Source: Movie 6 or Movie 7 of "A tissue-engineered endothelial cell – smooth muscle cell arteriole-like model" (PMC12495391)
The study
The authors build a perfusable tube, about 150 µm across, in a collagen I gel, seeding human brain vascular smooth muscle cells first and then human umbilical vein endothelial cells (GFP-HUVECs) inside them. They test its structure, barrier, response to flow and cell adhesion.

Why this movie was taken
It belongs to a set of eight filmed under sinusoidal flow (1 Hz, mean wall shear stress 20 dyne/cm²), with peak-to-peak amplitudes of 5 to 20 dyne/cm², in uncrosslinked or genipin-crosslinked (stiffer) gel. From the order of the set this is probably a crosslinked gel at 10 or 15 dyne/cm²; this is inferred, not stated. Single phase contrast view at the mid-plane, 10× objective, no fluorescence; the vessel runs horizontally with gel above and below. 10 frames per second, 101 frames; printed clock 00:00 to 00:10, read as 10 s. The green and blue grid is an overlay; its small scale label is hard to read (spacing probably 100 µm).

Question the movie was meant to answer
Does the vessel's inner diameter change during pulsatile flow, and if so by how much and with what timing?

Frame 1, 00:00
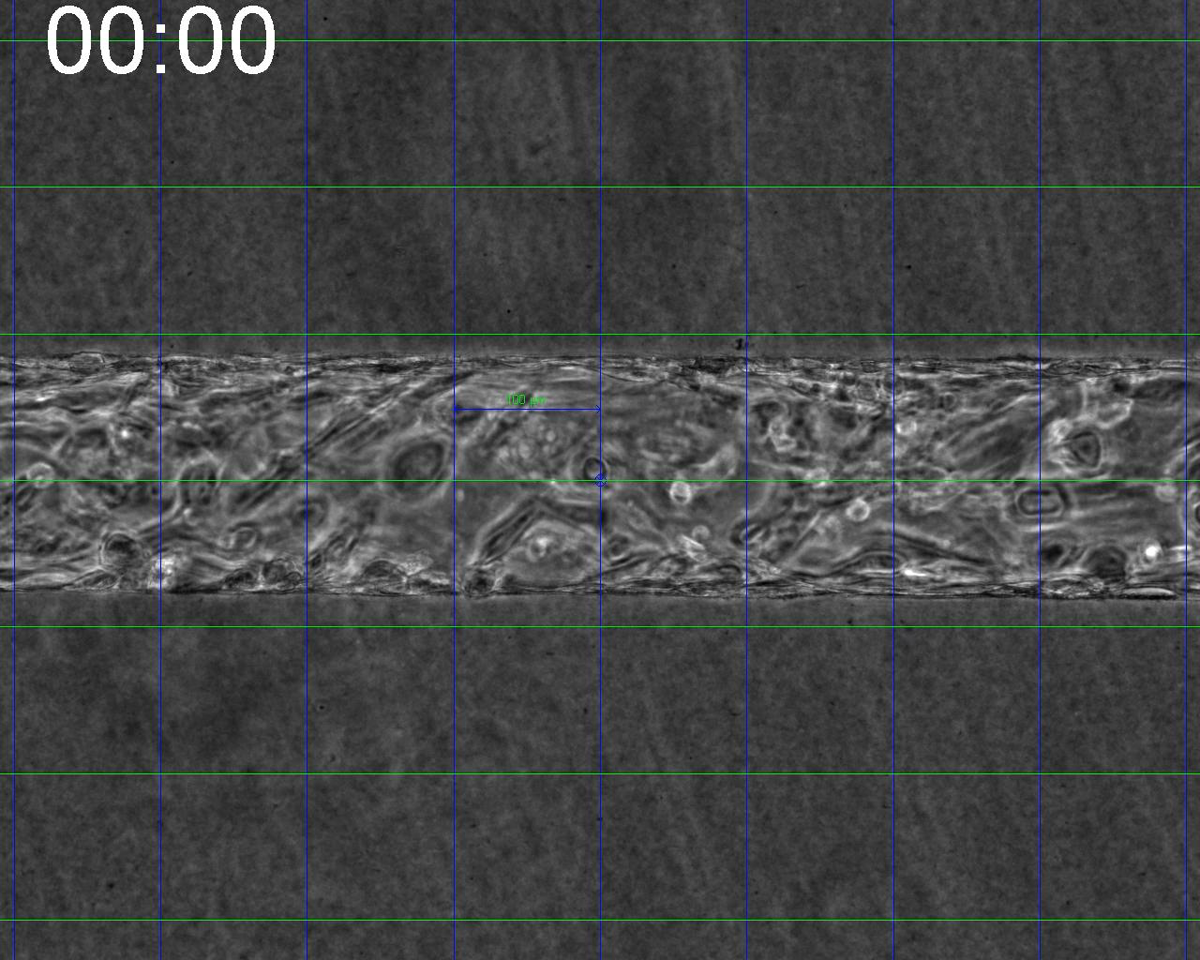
This engineered arteriole is a two-cell-type tube held in collagen I: endothelial cells line the lumen and take the shear of the flow, while brain vascular smooth muscle cells sit outside them against the gel. In a real arteriole, rising pressure stretches the wall until elastic matrix and muscle tension balance it, and muscle can then change its tone over seconds to minutes. Here each 1 Hz flow cycle should bring a pressure cycle, so the movie asks how far the wall yields and recoils per beat. At that speed any diameter change would be mostly passive, set by the gel (probably genipin-stiffened) and the cell layer, since smooth muscle contracts too slowly to follow each beat.

At the start the vessel is intact and open. Both walls run straight and parallel as thin, layered bands of flattened cells, about 165 µm apart at their outer edges if the grid is 100 µm, as its small label appears to read, and no gap separates them from the gel. Between them, elongated cells, many oblique to the axis, and some rounded ones cover the tube's surface; phase contrast cannot tell the two types apart. The rounded bodies may be loosely attached or dying cells. One frame cannot show the phase of the flow cycle or whether the muscle holds tone.

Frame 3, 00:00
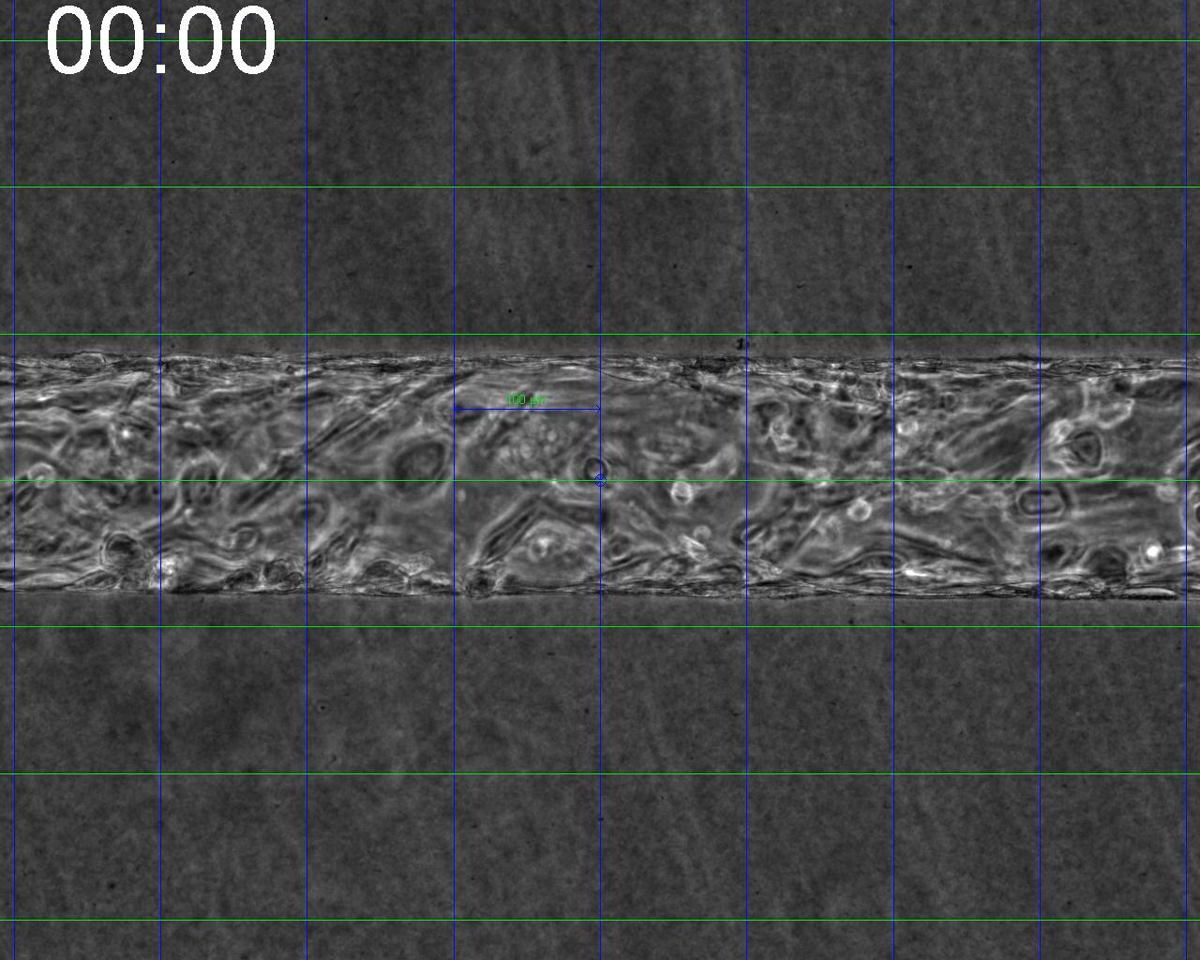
The vessel is already yielding to load: over about 0.2 s, a fifth of a flow cycle, its two cell-gel borders move apart by about 0.3 µm, roughly 0.2% of the diameter, while the wall slides about 0.7 µm along its own axis. Cells on the tube's surface and the nearby collagen slide the same way, so the tissue is carried along as a unit. The widening is what rising lumen pressure would produce in a tube bonded to an elastic gel. The axial slide could come from fluid drag, pressure on the gel's ends or movement of the device, and this view alone cannot separate these.

Both movements are smaller than one cell's thickness, so they deform the cells very little. The rounded cells travel with their elongated neighbours. At the stated mean shear, a free cell close to the wall would probably be swept out of view within about 0.1 s, so these bodies are held by adhesion to the wall or neighbouring cells, or lie outside the stream. That says nothing about whether they are healthy.

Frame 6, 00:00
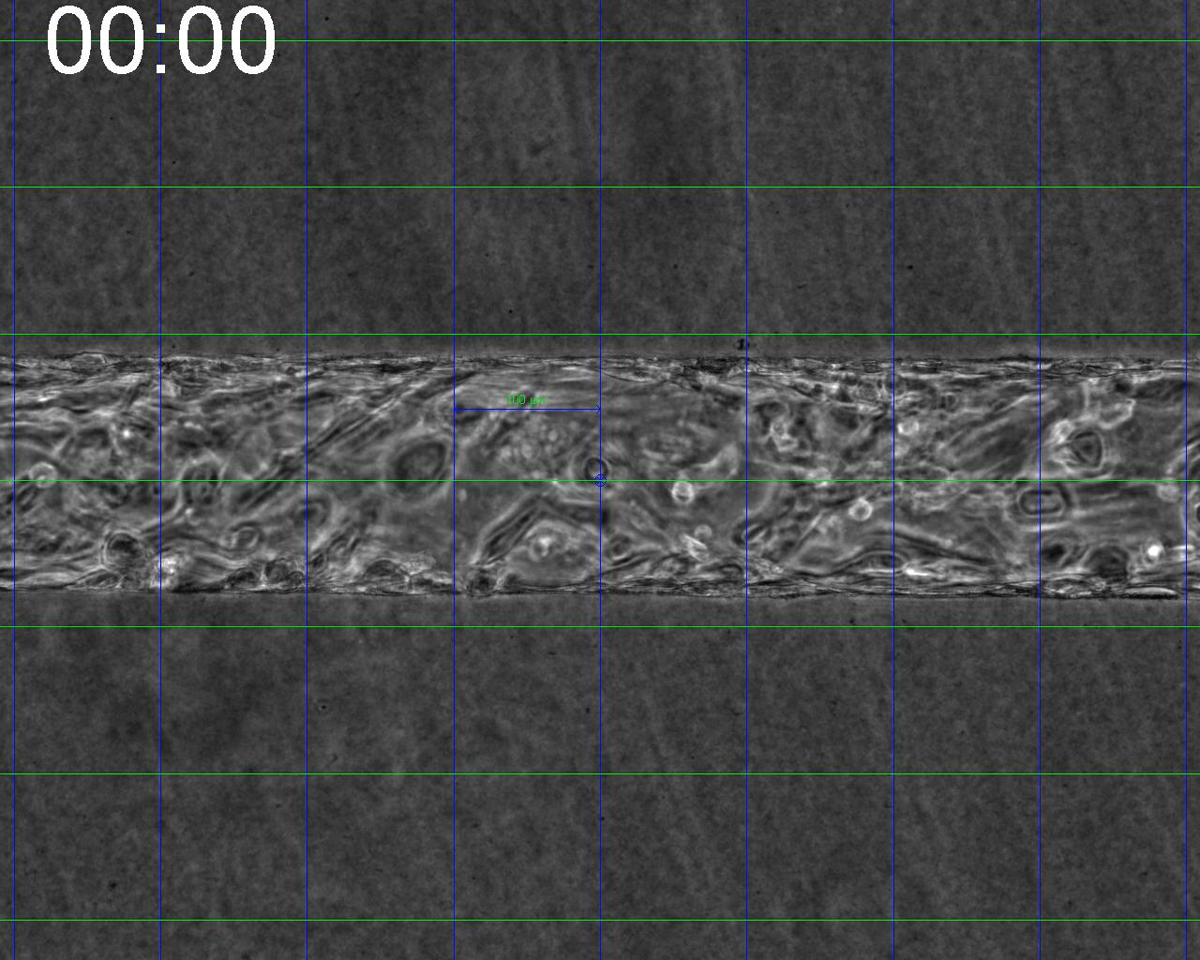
The vessel recoils: since the previous moment its borders have come back together by about 0.9 µm, about half a percent of the diameter. The two walls move inward by similar amounts, so this is a true narrowing rather than the whole tube shifting sideways. A falling lumen pressure would allow this, with the stretched collagen and cell layer pushing the wall back. The speed points to passive elasticity, because smooth muscle does not contract appreciably in 0.3 s.

The axial slide does not reverse with it. The wall has moved about another 0.6 µm in its first direction and is now near the end of that excursion, although the tube is already narrowing. The two motions therefore are not in step, so axial movement is not simply a by-product of widening. The oblique cells keep their spacing along the tube, so the wall is carried along its axis without visible axial stretch. The rounded cells move with it, consistent with firm attachment.

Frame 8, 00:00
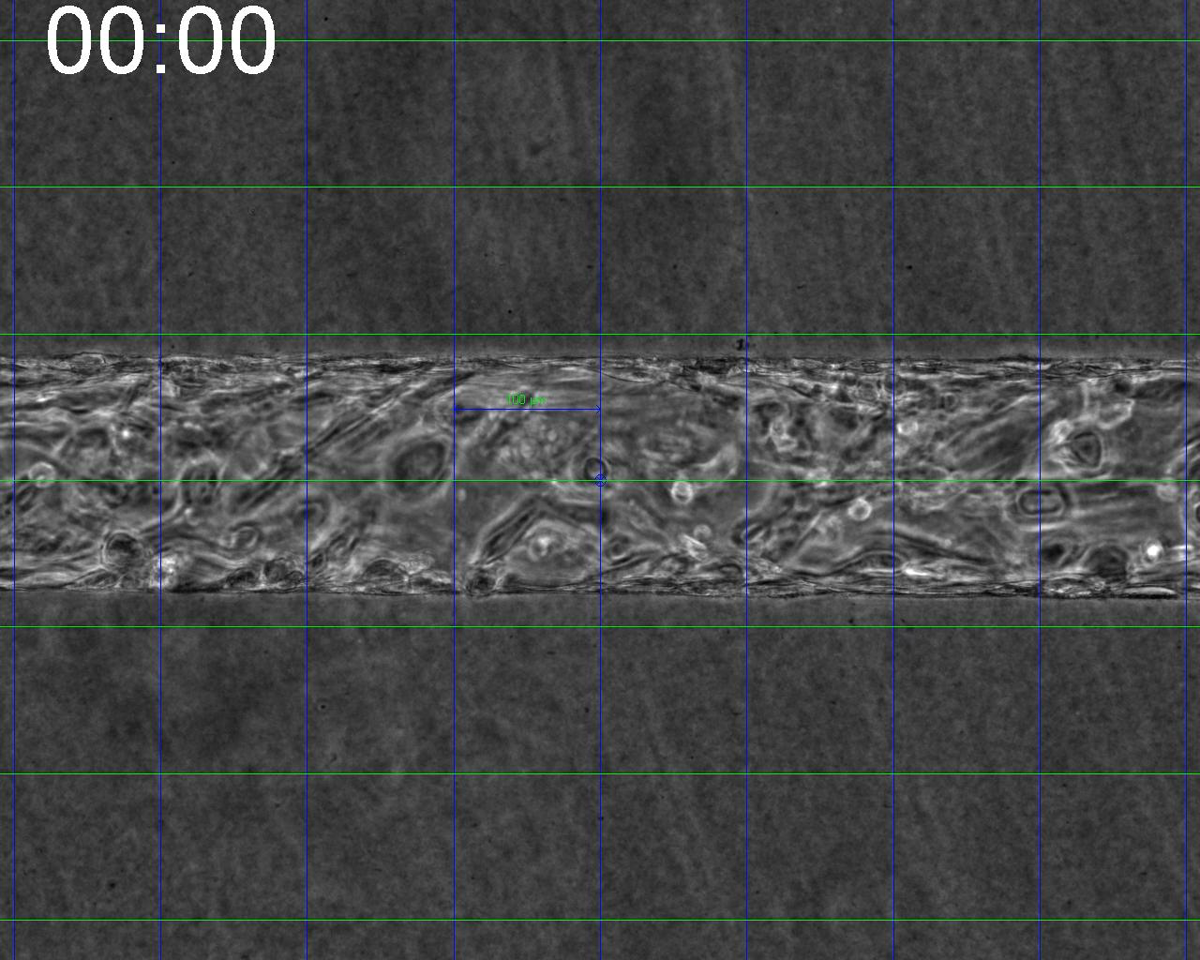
The vessel reaches the narrow end of its beat, with the borders about 0.4 µm closer than at the previous moment and about 1.3 µm closer than when the tube was widest half a cycle ago. That is a swing of roughly 0.8% of the diameter if the grid is 100 µm. Meanwhile the wall has begun to slide back along its axis, by about 0.5 µm, so axial return follows the recoil in diameter with a delay.

The layered cells along each border move with the collagen they rest on, and no gap opens, so the cells and gel deform as one bonded wall. The endothelial cells here would feel the beat mainly as changing shear, and the smooth muscle would receive under 1% circumferential stretch. The rounded cells also keep their neighbours. How much of the small stretch is due to stiff gel and how much to a modest pressure pulse cannot be told from the wall alone.

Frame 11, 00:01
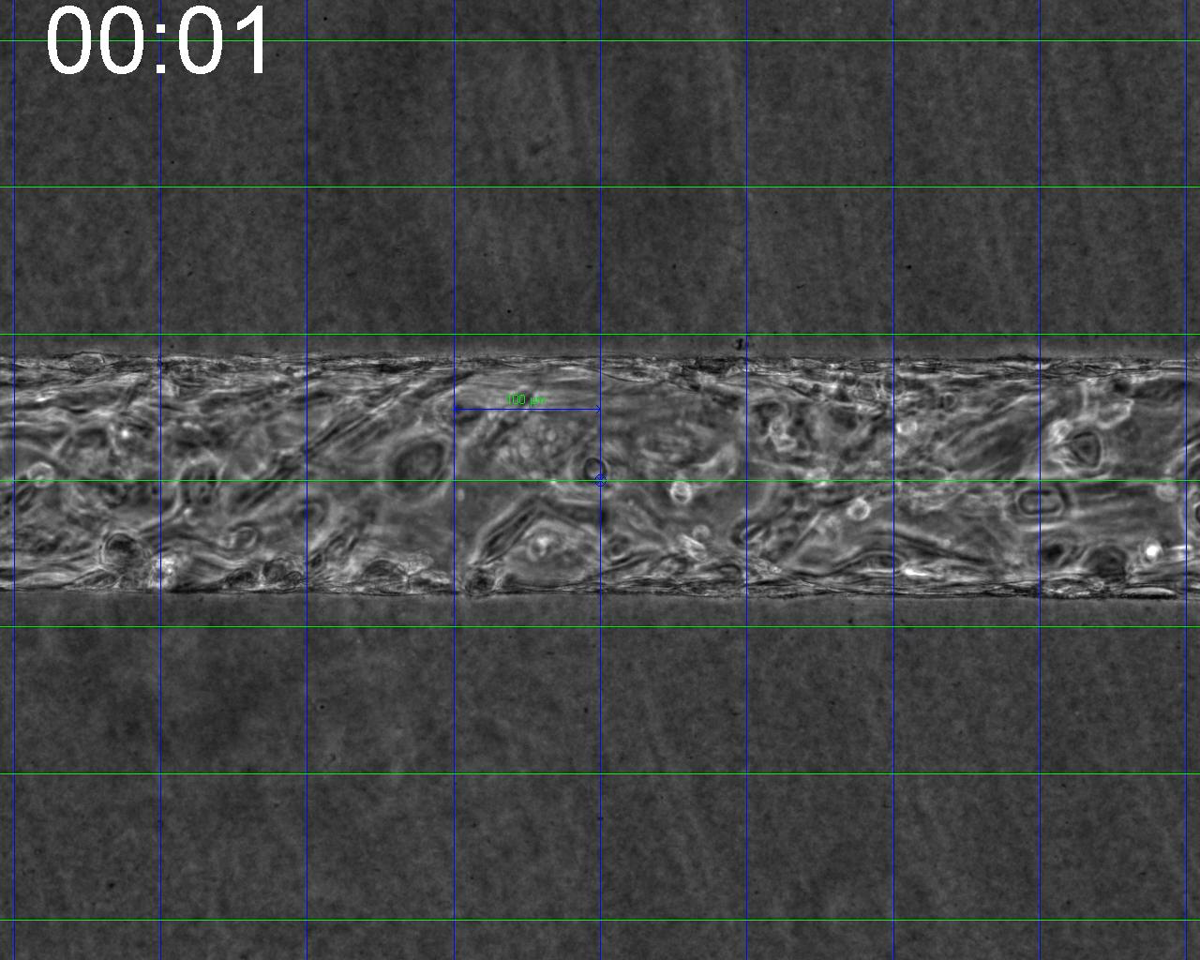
The vessel has now been through about one full beat and is widening again, its borders about 0.45 µm further apart than at the narrow point, while its axial slide is almost undone. The first cycle therefore combines a diameter swing of about 1.3 µm, under 1%, with an axial excursion of about 1.3 µm, and both reverse. The diameter is widest about 0.2 s before the wall reaches its furthest axial point. Reversal of both within a beat fits elastic loading at the pump's 1 Hz, though the frames do not measure flow or pressure.

The size is informative about load. In a 150 µm tube, a shear swing of 10 to 15 dyne/cm² requires the pressure drop to vary by roughly 27 to 40 Pa per millimetre of vessel. The pressure pulse here depends on the unseen downstream resistance, but over several millimetres it could stretch a soft gel far more than this. A genipin-stiffened gel carrying most of the load is therefore plausible, though not proven. One beat is too short to judge a slow change in muscle tone.

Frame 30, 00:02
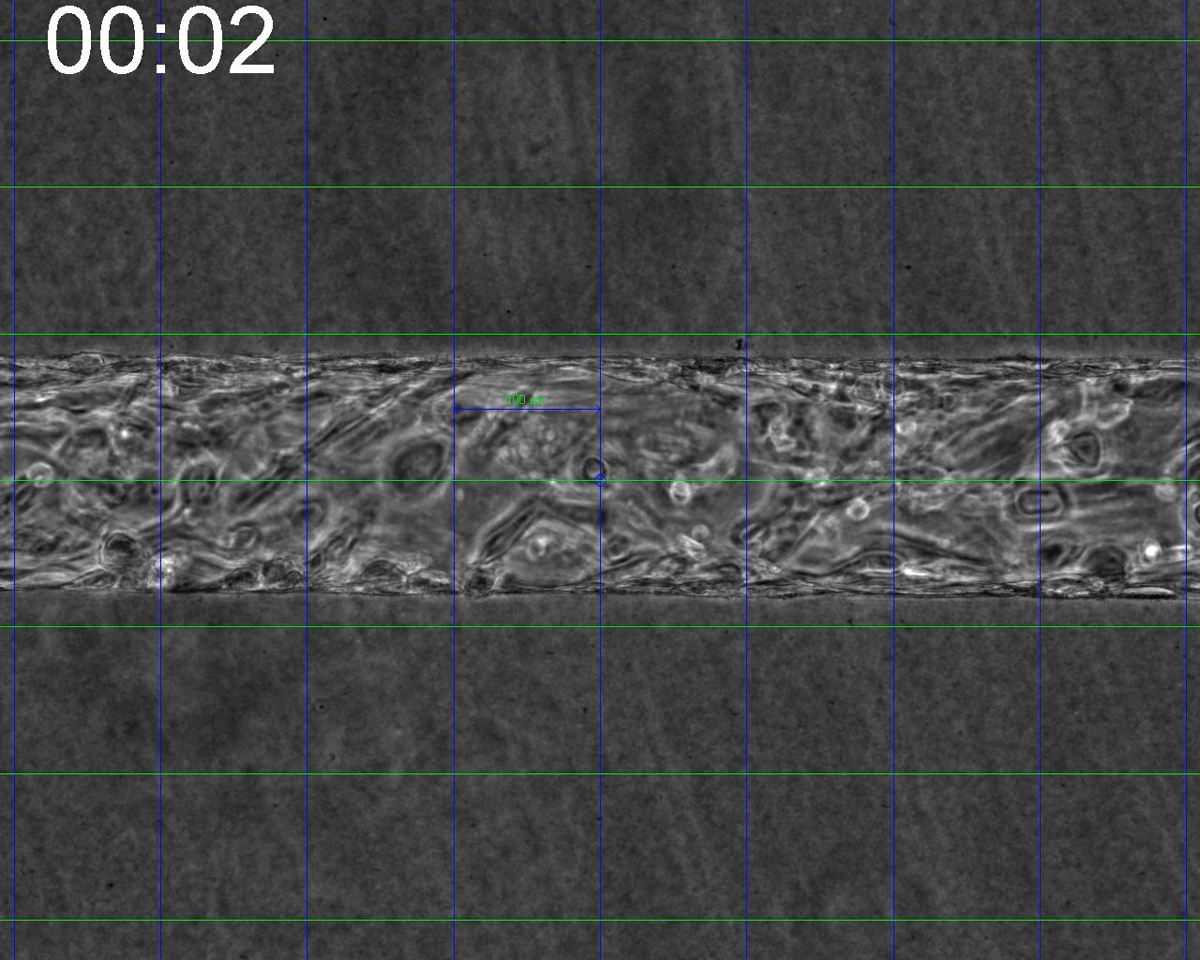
The vessel beats about twice more, and its diameter swings by about 1.0 µm each time, near 0.6%. It widens and recoils once per second, followed about 0.2 s later by the axial slide of a little over 1 µm. It returns to almost the same mean width, so loading is not making the wall creep outward measurably, and any slow change in smooth muscle tone is below about 0.1 µm of width, though two seconds is short for such a response.

One cell behaves differently. A bright, rounded cell beside a triangular neighbour shifts slowly and steadily relative to the wall, by under 1 µm so far, while other rounded cells stay fixed. It may be slipping on a weak attachment or changing shape.

For a tube in a thick elastic gel, a 0.6% swing corresponds to a pressure pulse of about 4 Pa for each kPa of gel modulus. Genipin-collagen gels made elsewhere reached 12.5 kPa (PMC9957210), which would imply about 50 Pa here, a plausible share of the pressure needed to drive this flow.

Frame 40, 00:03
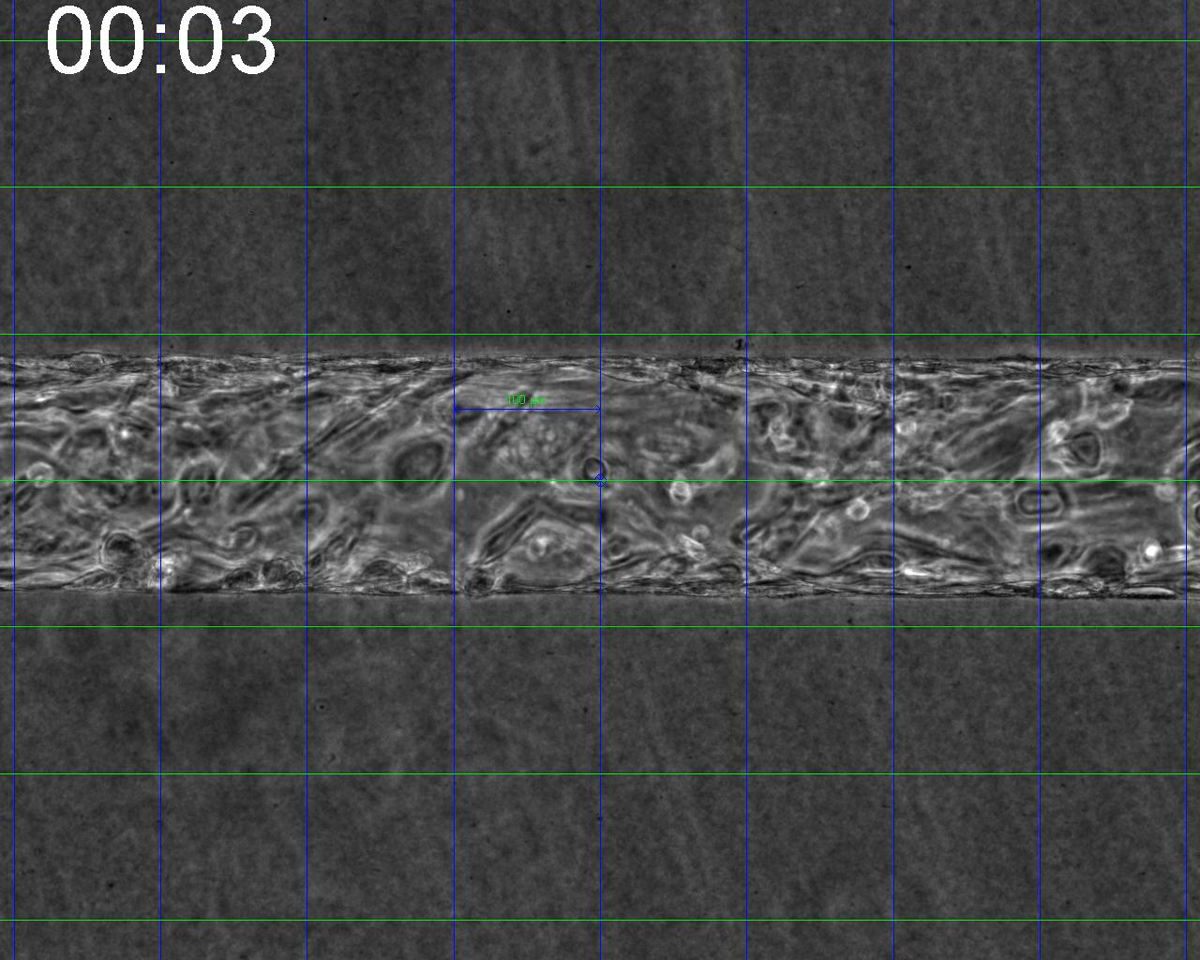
The vessel goes through one more beat of stretch and recoil, about 1.1 µm in diameter, and comes back to nearly the same width and axial position, so the deformation stays elastic. The inner and outer faces of the flattened cell layers move together to within about 0.1 µm. The inner diameter therefore probably swings by about 1 µm too, near 0.7%, and the cell layers are not visibly squeezed between lumen pressure and matrix. The adjacent collagen is pushed outward with the wall, by roughly two thirds as much, and slides along the axis with it, so the gel shares the load well beyond the cell layer.

The bright rounded cell continues its slow shift, while the oblique cells keep their orientation. The latter is expected: in other endothelial cultures, realignment to flow takes hours, and flow-triggered relaxation of smooth muscle usually takes many seconds to minutes. About four seconds of beating therefore measures passive compliance but does not test whether this muscle can respond.

